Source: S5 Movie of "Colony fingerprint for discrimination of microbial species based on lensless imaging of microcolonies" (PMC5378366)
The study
The authors place microbes on a thin agar layer directly above a CMOS image sensor, with no lens, record them over hours of incubation, and extract measurements from the images to ask whether microbial species can be told apart.

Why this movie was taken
It is one of five recordings, one per species; this one is the yeast Candida albicans (ATCC 10231). A dilute suspension (1 µl, 3.2 × 10^5 cells/ml) was put on LB-agarose in a sealed chamber at 37°C. A blue LED 12 cm above lights the chamber; there is no stain or fluorescent marker. The grey image is the transmitted and scattered light projected onto the sensor. Single panel. The printed clock runs from 00 h 00 min to 10 h 00 min; the paper states one image every 5 min, but the file's frame count does not match this exactly. The sensor area is 6.55 × 4.92 mm; the frame is probably the whole sensor (about 10 µm per pixel), which is not stated. No scale bar. Dust or chamber marks may be present; they are not labelled.

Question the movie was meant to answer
What can be seen of the plated yeast over the incubation, and how do its size, shape and brightness pattern compare over time and across the field?

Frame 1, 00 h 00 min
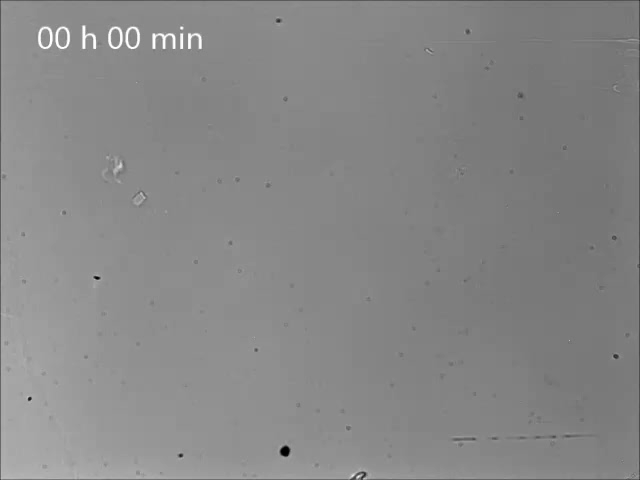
Candida albicans has just been seeded as scattered single cells on a thin agarose layer, and no colony is yet recognisable. About 320 cells were delivered, each typically an ovoid yeast 4-6 µm across, smaller than one sensor pixel, so a founder could go undetected or cast only a faint diffraction shadow.

The LB supplies peptides and amino acids but little sugar. The cells must import and deaminate these for carbon and nitrogen, adjust to 37°C, and re-enter the cell cycle. Each bud then remains near its mother, so one founder becomes a mound of descendants whose walls and cytoplasm refract and scatter light. Candida can also switch to filaments, and in other work 37°C and near-neutral pH favour hyphae, which would give a fringed rather than smooth, round colony. The recording therefore probes lag, expansion rate, colony form and optical density, and whether separate founders behave alike.

The field is nearly uniform, as expected before growth. The many faint specks could include cells, but several appear tens of micrometres wide, so dust or marks on the chamber are just as plausible. The opaque spots, angular fragment and broken line are probably not yeast. Only growth in place will identify living founders.

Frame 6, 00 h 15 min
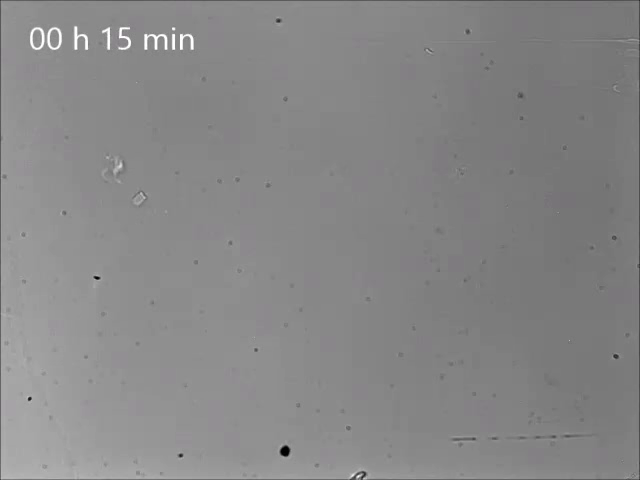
The yeast show no visible growth over the first 15 minutes. The dark specks and larger objects keep their places and sizes, and the few faint specks that gain or lose contrast do so within compression flicker.

This fits cells still in lag, but it does not demonstrate lag. In other work, *Candida* in good medium at 37°C takes roughly an hour or more to double, so even a founder already in cycle would have added at most part of a bud. A newly emerging germ tube, about 2 µm wide, would also fall below one pixel. Out of sight, the cells are probably warming, inducing amino acid and peptide transporters, and rebuilding ribosomes before budding or germ-tube growth.

The fixed positions do not separate yeast from dust, because *Candida* is non-motile and cells settled on agarose would stay put too. The interval mainly provides a stable baseline against which later growth in place can be judged.

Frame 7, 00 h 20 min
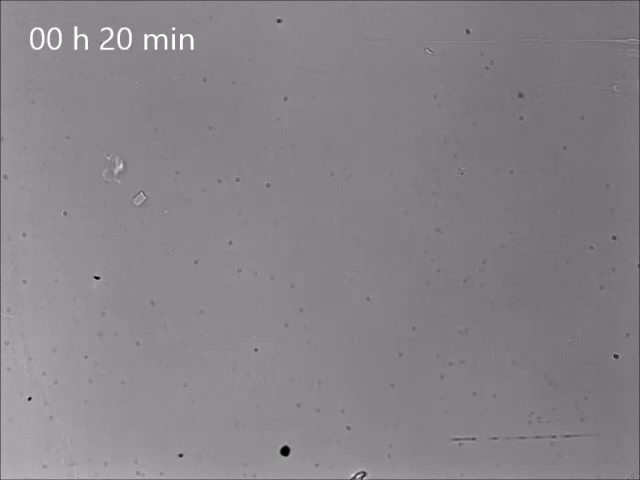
The yeast show no resolvable growth in these five minutes. No speck enlarges, elongates or gains a fringe, and none becomes a growing cluster. Several faint specks look crisper, but they do so together with the overall image tone, so this is more likely image refresh than cells becoming denser.

A few faint specks in the upper left may sit about one pixel away from their earlier positions, while the nearby opaque spot stays put. If real, this would be passive, perhaps the agarose relaxing as it warms, since *Candida* does not swim. It would also suggest that those specks lie in a different layer from the opaque marks, but the shift is too small to identify them as cells.

Five minutes is only a small fraction of a yeast cell cycle, so the founders may be in lag or already enlarging toward a first bud or germ tube. This recording cannot yet distinguish these.

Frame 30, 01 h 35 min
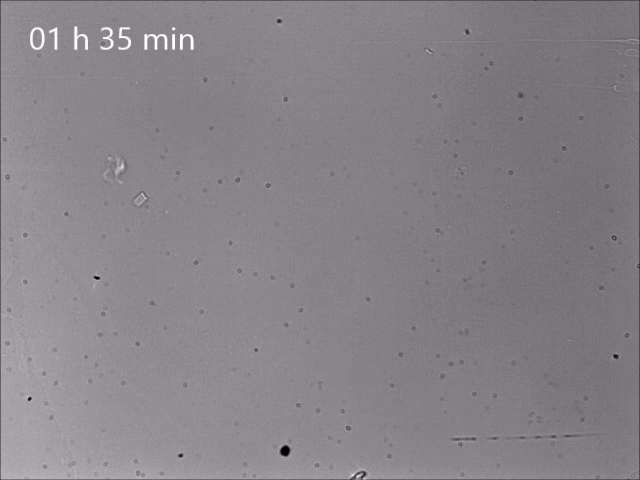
The yeast are probably leaving lag and enlarging or making first buds, though no colony has formed. Many faint specks now stand out as small dark rings, and about twice as many rings can be told from the background as at the start. Some of that is early image cleanup, but nearly all isolated rings keep darkening after the first half hour, while several fixed opaque marks do not change, so the cells themselves are probably bending more light. A mother with a bud has more wall and cytoplasm to refract light, so its diffraction shadow could deepen before it widens. No ring clearly broadens or grows a fringe, so neither division nor hyphae can be claimed.

One opaque mark near the right edge is an exception: it darkens steadily in place, so it may hold living cells, although it lacks a ring.

Toward the left edge, the rings have shifted slightly inward and the angular fragment by about 10 µm, past the fixed opaque spots, probably because the agarose is shrinking or relaxing. This strengthens the earlier hint of separate layers: the rings lie on or in the gel, where cells should be. Their width of tens of micrometres, which I took as favouring dust, also fits single-cell diffraction.

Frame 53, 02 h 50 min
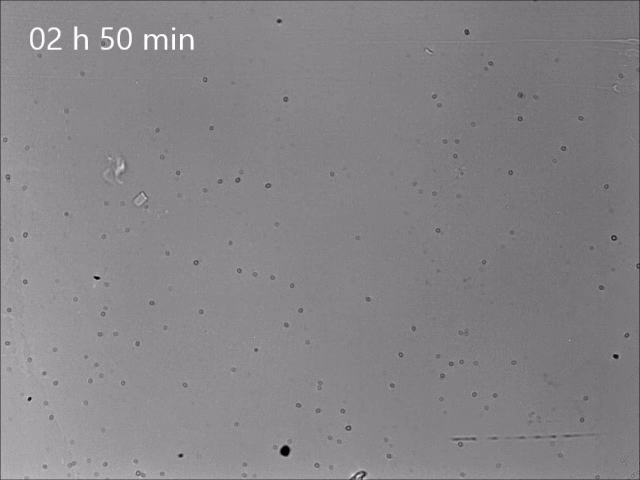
Many of the yeast founders are probably budding now, each turning from a single cell into a cluster of a few cells. Their rings darken gradually across the interval, and many gain a sharper rim around a paler centre, while the opaque marks hardly change. A few rings emerge where almost nothing was visible, including one beside the angular fragment. More walls and cytoplasm stacked at one spot would bend more light out of the direct beam and deepen the shadow before widening it.

The response is uneven: some founders darken strongly, while others stay faint and a few specks fade. A change in gel thickness could also sharpen rings, but would more likely affect neighbours alike, so growth with differing lag times is the better explanation. The faint ones may be late starters, dead cells or debris.

The rings scarcely widen and show no fringe, so radial colony spread is not yet visible. Neither buds nor short filaments can be resolved at this pixel size, so the growth form remains open.

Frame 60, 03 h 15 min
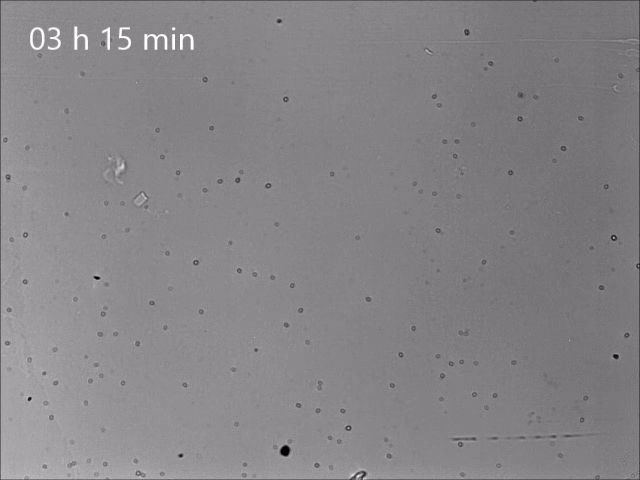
The yeast are probably still adding cell material, by small steps that are clearer across many founders than in any one. Over these 25 minutes the rims deepen in about nine of ten isolated rings, and the total shadow of a typical ring grows by roughly 10-20%, while the fixed specks show no such trend. That supports my earlier reading that many founders are budding. No founder sends out a fringe, and no neighbouring rings merge.

At a doubling time of about an hour, each dividing founder should have gained roughly a third more cell mass. The smaller gain in shadow could mean slower division on sugar-poor LB, but shadow need not rise in proportion to mass, so the rate remains uncertain.

Dark and faint rings have nearly the same width, about 50-60 µm if the frame spans the whole sensor, which suggests that diffraction across the agarose sets the width, while the amount of cell material probably influences the darkness. A cluster of a few cells, only 10-15 µm across, would stay hidden inside that pattern.

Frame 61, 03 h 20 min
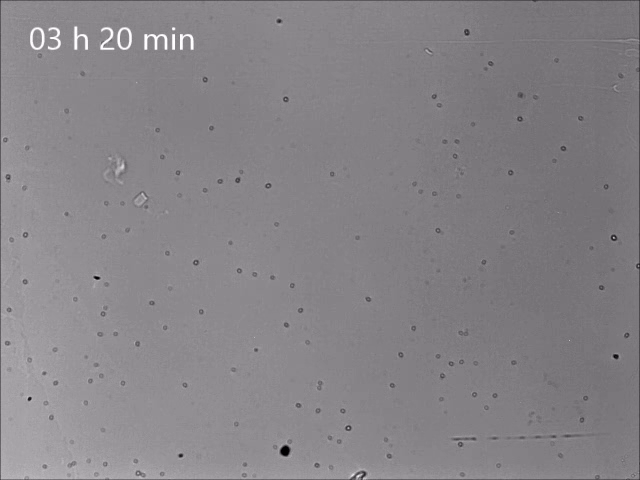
The yeast show no visible growth over these five minutes. The rings keep their places, widths and relative darkness, none gains a fringe, and no new ring appears. The faintest specks soften together with the background grain, so this is compression rather than cells lysing or detaching. Even a founder doubling every hour would add only about 6% to its mass in this time, too little to alter its shadow measurably, so the stillness cannot separate slow growth from arrest.

The rings number roughly a hundred or more, the same order as the 320 or so cells delivered, and some of those cells may lie outside the field. This modestly supports reading most rings as single founders or their small clusters, though a count cannot rule out debris in any one of them. Each live founder is probably still importing and deaminating amino acids to build wall and cytoplasm, below what this sensor resolves.

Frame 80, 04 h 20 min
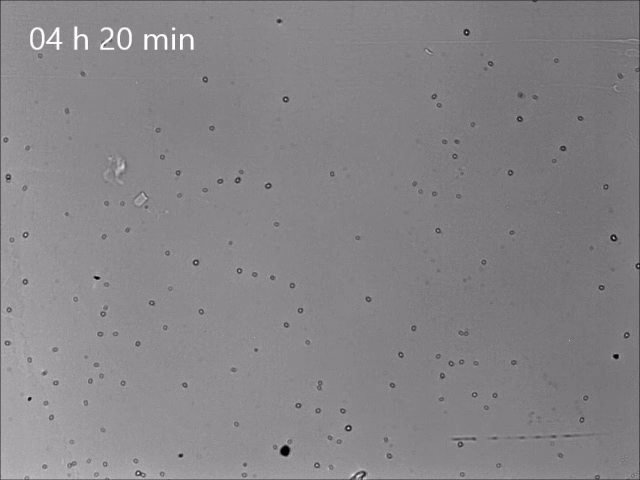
Many yeast founders are probably adding cells, each as a compact cluster. Over the hour essentially every isolated ring gains a darker rim, and most gain a brighter centre, most clearly in founders that were already dark; the total shadow of a typical ring grows by roughly 40-50%. Most opaque spots and the angular fragment stay the same, so this slow, one-way change across separate founders is more than flicker. Daughter cells held beside their mothers would bend more light, and a small refractile mound can act as a weak lens, brightening the shadow's centre.

The rings widen by only about 5-7%, so the clusters probably remain within the diffraction pattern. A few faint rings near the upper left look slightly oval, as an elongated cluster or short filament might, but this is only a pixel or so. No fringe appears. Other founders stay faint, so differences in lag, growth rate or viability persist. Gel thinning could sharpen rings too, but should do so more evenly.

At the lower left, one faint round speck has turned into a darker oblique smear, perhaps a cluster growing unevenly or lying over debris.

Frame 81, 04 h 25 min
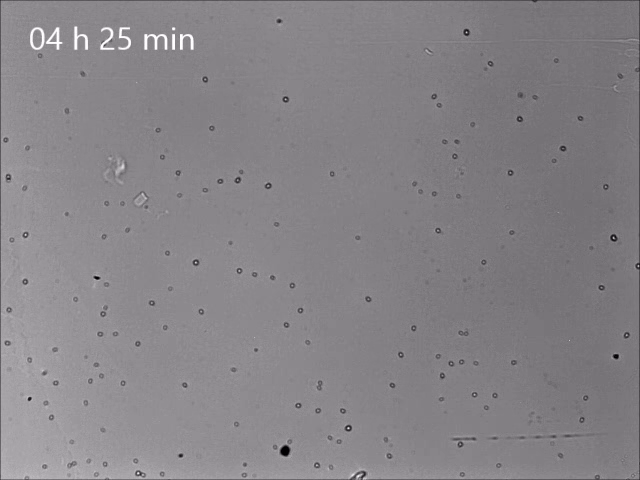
The yeast show no resolvable growth over these five minutes. Each ring keeps its place, width, dark rim and bright centre, and no founder sends out a fringe. The faint smudges that soften or reappear do so with the background grain, so they are compression rather than cells lysing or starting up. The slow gain inferred over the previous hour is too gradual to test in one step.

The closest founders are still separate: one touching pair right of centre remains two distinct rings, about 60 µm apart if the frame spans the sensor. Clusters of a few cells would be only 10-15 µm across, so probably just their diffraction patterns touch, not the cells. Amino acids should diffuse across such a gap in seconds, so these neighbours probably draw on the same medium. Founders that differ in darkness are therefore more likely to differ in lag, growth rate or viability than in local food supply.

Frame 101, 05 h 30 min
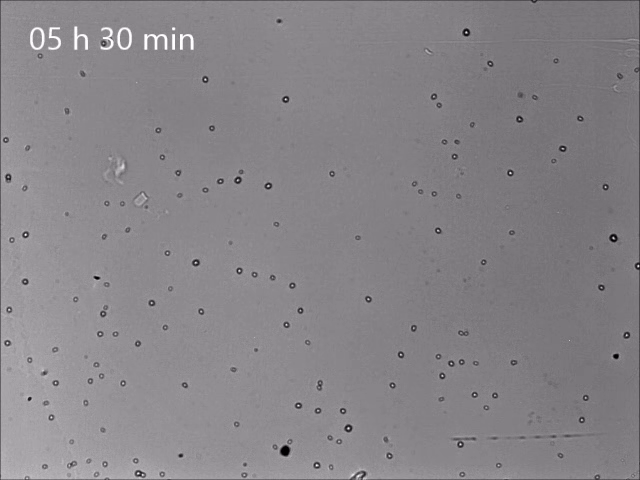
Many yeast founders are probably still adding cells in compact clusters. Over this hour their rims darken and most of their centres brighten by small, cumulative steps, and the total shadow of a typical ring grows by about half, while most opaque spots and the angular fragment do not change. The gain now reaches several founders that were fainter, such as the pair beside the angular fragment, which fits late starters catching up. A few smudges and faint specks barely change and may be dead cells, debris or very slow growers. Part of the crisper look may be compression, but the unequal gain among neighbours argues against that alone.

The rings now widen measurably, by about a tenth, from roughly 52 to 58 µm at half depth if the frame spans the sensor, and by about a fifth in the largest. A founder that had divided hourly since about 1 h 30 min would be only some 16 cells, roughly 20-25 µm across as a flat patch, still largely hidden within its diffraction pattern, so the largest are probably ahead of that. In other work, *Candida* hyphae extend roughly 10-20 µm per hour, so sustained filaments could by now reach beyond the rings. None is seen, which modestly favours compact budding, although filaments 2 µm wide could be too faint to detect.

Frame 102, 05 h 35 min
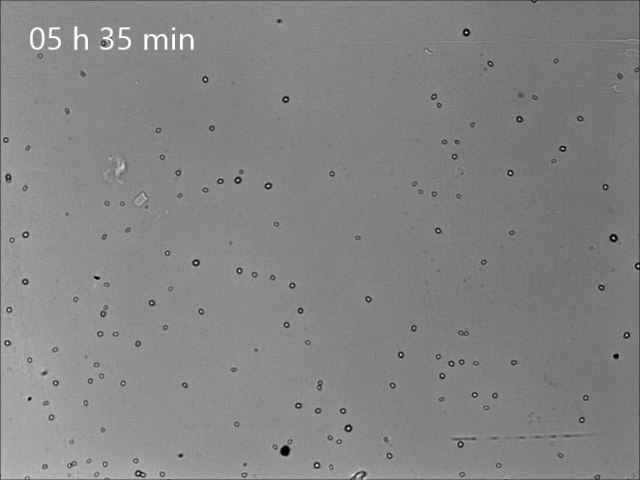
The yeast show no resolvable growth over these five minutes. Each founder's ring keeps its place, rim and bright centre, none gains a fringe, and the slight changes in the faintest specks are no larger than compression flicker. At an hourly doubling, a 16-cell cluster would gain only about one cell in this time, so the stillness cannot separate slow growth from arrest.

The founders' inequality is informative. Right of the angular fragment, one of the darkest founders lies about 100 µm from a very faint one, if the frame spans the sensor. Gel thickness and nutrients should be nearly the same for both, so they probably differ in lag, growth rate, viability or starting cell number, or the faint one may be debris.

My 03 h 15 min remark that dark and faint rings are nearly equally wide no longer holds well: the darkest now look roughly a third wider. Larger clusters could cause this, but stronger contrast also makes a ring's outer edge easier to see.

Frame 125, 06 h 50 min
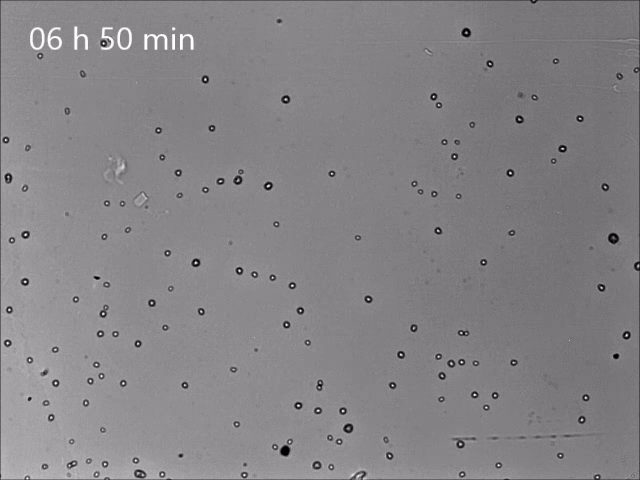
The *Candida* founders have probably become small colonies that are starting to outgrow their diffraction patterns. Over these 75 minutes every isolated growing ring widens, by about 15% on average, and the change is plainest in the most advanced: the darkest rings, especially the large one near the right edge and the one to the right of the big opaque spot, thicken to about 107 µm if the frame spans the sensor, and their bright centres shrink relative to the dark rim. Most other colonies still gain a brighter centre. More layered, refracting cells would do this, and most opaque spots keep their size and darkness, which argues against a general sharpening.

Two close pairs, at the left edge and along the bottom left, now share almost continuous outlines, probably as the patterns of neighbouring colonies overlap; whether their cells touch is unresolved. The fainter founders gain contrast and widen more slowly, so the early inequality persists, as expected if each colony multiplies from a different start.

Hourly doubling since 1 h 30 min would give about 40 cells, a flat patch roughly 30 µm wide, so the widest rings may have started earlier, divided faster or begun as several cells. Their edges stay smooth, which further favours compact budding, though sparse hyphae could escape detection.

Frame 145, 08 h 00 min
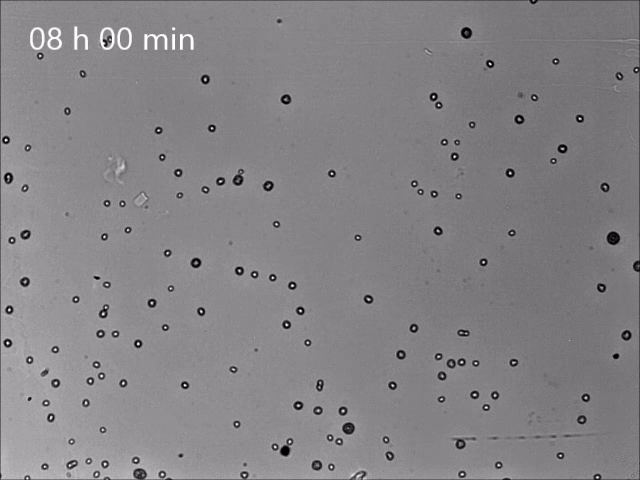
The most advanced *Candida* founders are probably now true microcolonies, with enough cells for their own size to shape the shadow. Over these 70 minutes all isolated growing colonies widen, a typical one from about 66 to 78 µm if the frame spans the sensor. The largest, near the right edge and right of the big opaque spot, widen by about a quarter to roughly 130 µm, and their bright centres give way to nested rings inside a dark disc. A broader, thicker mound would bend light through steeper edges and diffract it differently. Most smaller colonies still have one bright centre, suggesting a common sequence reached at different times.

Close neighbours also grow toward each other: the touching pair right of centre gradually joins into one figure-eight outline, and the bottom-left pair, two touching rings before, fills out into one broad disc with several bright points inside. Cell contact remains unresolved.

Hourly doubling since 1 h 30 min gives about 90 cells, a flat patch near 50 µm wide, so many small rings may still be mostly diffraction. Outlines stay fringe-free, still favouring compact budding, while unchanged faint specks are probably debris or nongrowing cells.

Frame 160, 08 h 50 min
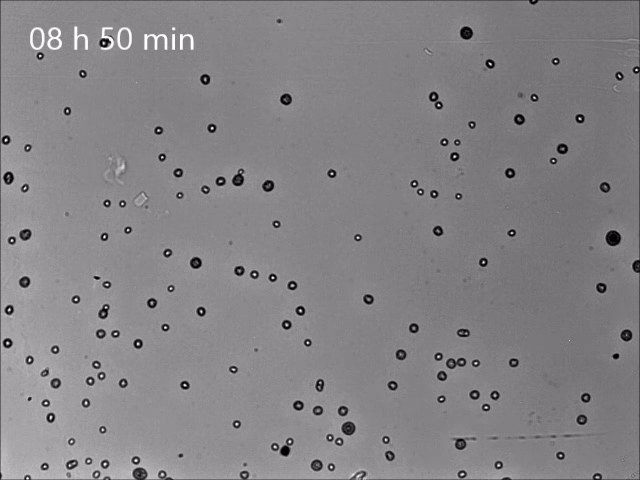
More *Candida* microcolonies are probably becoming broad and thick enough to stop acting as simple lenses. Over these 50 minutes, mid-sized colonies, such as those at the left edge and beside the angular fragment, lose their single bright centre to a darker, structured interior. This repeats what the largest did earlier, supporting one growth sequence entered at different times. The joined colony at the bottom left also fills in.

Every isolated growing colony widens, a typical one by about 12%, from roughly 78 to 88 µm, and the largest to about 150 µm if the frame spans the sensor. Diffraction pads these widths, so the true colonies probably widen by somewhat more, perhaps 15-20%. Hourly doubling would widen a flat sheet by about a third in this time, but a mound of constant shape by only about a fifth. The widening therefore fits cells dividing nearly hourly while piling upward as well as outward, or a flatter colony dividing more slowly; colony height is not visible here.

One oblique dark smudge at the lower left gradually gains a ring with a pale centre, so this one is probably a living, delayed or unevenly growing colony rather than debris. Edges remain fringe-free, still favouring budding.

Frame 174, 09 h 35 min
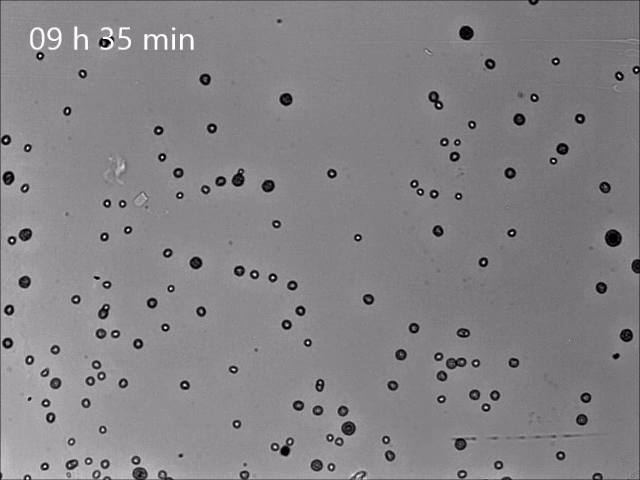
The *Candida* microcolonies are still enlarging as compact mounds, probably by continued budding. Over these 45 minutes every isolated growing colony widens, a typical one by about 9% to roughly 96 µm, and most become darker inside, as more of them lose the bright centre. The closely joined pair in the lower right fills out gradually into a fuller oval with two bright centres, consistent with neighbours growing together, though cell contact is unresolved. Two larger neighbours near it now touch at their dark rims. The small colonies keep their single bright centre, and no founder newly appears.

The widest single shadow is now about 170 µm across and the smallest growing ones about 70-75 µm, if the frame spans the sensor. Because diffraction inflates the small ones most, the gap in cell number probably exceeds two doublings, from earlier starts, faster division or clumped founders. The widening is a little slower than over the preceding hour and a half. Nutrient exhaustion is an unlikely cause: even a few hundred cells per colony would be sparse for this medium. Limited oxygen in the sealed chamber, poor carbon supply or more upward piling is possible but untested.

Edges stay fringe-free.

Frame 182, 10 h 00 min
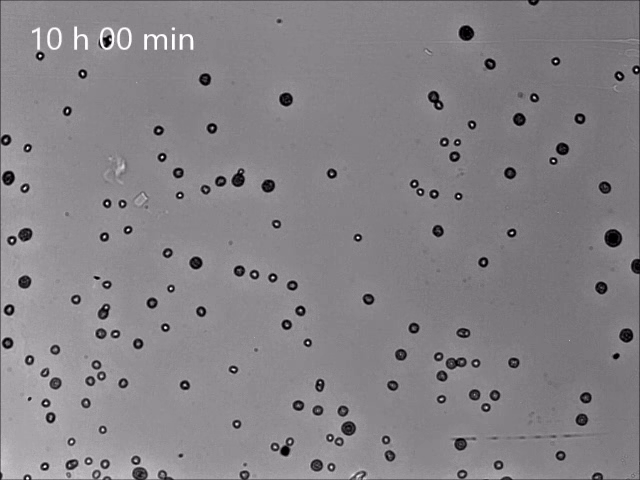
The *Candida* microcolonies are still enlarging in these last 25 minutes, probably by continued budding, but more slowly than before. Nearly every isolated colony widens a little, by about 3-4%, and its total shadow grows by roughly a tenth, while the non-growing specks do not. The steps are under one sensor pixel for each edge, so they show across many colonies rather than in one. The largest colony, near the right edge, reaches about 178 µm if the frame spans the sensor, and its interior becomes fully dark; in most others the centre also dims. More cells piling up inside the mounds would do this. The joined pairs remain joined, and no late founder appears.

A typical colony now gains about 8 µm in width per hour, against 10-14 µm per hour between about 07 h and 09 h. This may be an early slowing of division, more growth upward than outward, or both; it is not a plateau.

At 10 hours the founders still differ: small colonies keep one bright centre, while large ones are dark and structured. Neighbours of both types share much the same medium, so lag, division rate or founder number probably explains the spread better than local nutrients. All edges remain smooth at this resolution, which favours compact budding over extensive filamentation despite 37°C, though short or sparse hyphae cannot be excluded.

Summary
Each *Candida* founder that grew stayed close to where it landed and, probably by repeated budding on amino acids and peptides from the LB, built a compact mound that bent and scattered more light. At 00 h 00 min some founders already cast faint shadows. By 01 h 35 min most could be told from the background, and by 03 h 20 min nearly all of about 136 founders could. By 04 h 25 min rims were darker and centres brighter, with little widening, because diffraction probably still set the width. Between 04 h 25 min and 06 h 50 min the shadows began to widen, from about 52 to 66 µm for a typical colony at half depth. From about 08 h 00 min the largest were dark, nested-ring discs, and mid-sized colonies followed. At 10 h 00 min a typical colony measured about 99 µm, and large discs coexisted with small bright-centred rings. Close neighbours had joined in outline, though cell contact is unresolved. Growth never stopped, but widening eased from about 10-14 µm per hour at 07-09 h to about 8 µm per hour at the end. Individual cells, divisions and lag were never resolved. The widening around 07-08 h would fit roughly hourly doubling in a mound of constant shape, or slower doubling in a flatter colony.

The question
The movie answers partly. The growth of scattered founders into round or oval, smooth-edged microcolonies is clear from 02 h 50 min, 06 h 50 min and 10 h 00 min together. Single-colony shadow widths finally range from about 75 to 180 µm, if the frame spans the sensor. Brightness changes from faint ring, to dark rim with bright centre, to dark structured disc, reached at different times by neighbouring colonies; small colonies remain at the middle stage. True colony width is uncertain because diffraction inflates the shadows, especially small ones. Cell number, thickness and sparse hyphae are unresolved. In the companion recordings, *E. coli* forms much wider colonies with rough edges and *P. aeruginosa* pale lobed ones, whereas *S. aureus* also gives round, bright-centred rings that later become nested discs. Outline alone therefore does not mark *Candida*; its founders are visible as faint dark discs much earlier than most colonies in those bacterial recordings, and its largest discs end darker in the middle. One recording per species cannot show how reliable these differences are.

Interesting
1. Founders with darker shadows at the start tended to become the largest colonies (rank correlation about 0.7 among 67 isolated founders), including those near the right and top edges. Founder clumps, large cells or earlier budding could explain this. A few specks faded or stayed the same without growing, probably debris or nongrowing cells. Fairly sure of the link, not of its cause; image founders microscopically with a viability dye, then track each colony.

2. No fringe appears despite 37°C, which favours hyphae in other work (PMC7161696); this strain has been reported to grow in the hyphal form (PMC9322443). Compact budding may reflect the medium or inoculum. I am fairly sure extensive radial filamentation is absent, but not that hyphae are. Test by high-magnification imaging, with a serum-containing positive control.

3. Most opaque marks keep their size and darkness for ten hours, which rules out a general sharpening as the cause of colony darkening. One near the right edge does not: it turns from grey to fully opaque and grows from about 40 to 65 µm across. It could be a dense yeast cluster lying nearer the sensor, or a growing bubble or crystal. Low confidence. Separately, the angular fragment and specks near the edges drift inward by up to about 15 µm, mostly in the first hours, past the fixed marks; gel shrinkage is likely. Test with embedded beads, gel-thickness measurement and a cell-free chamber.

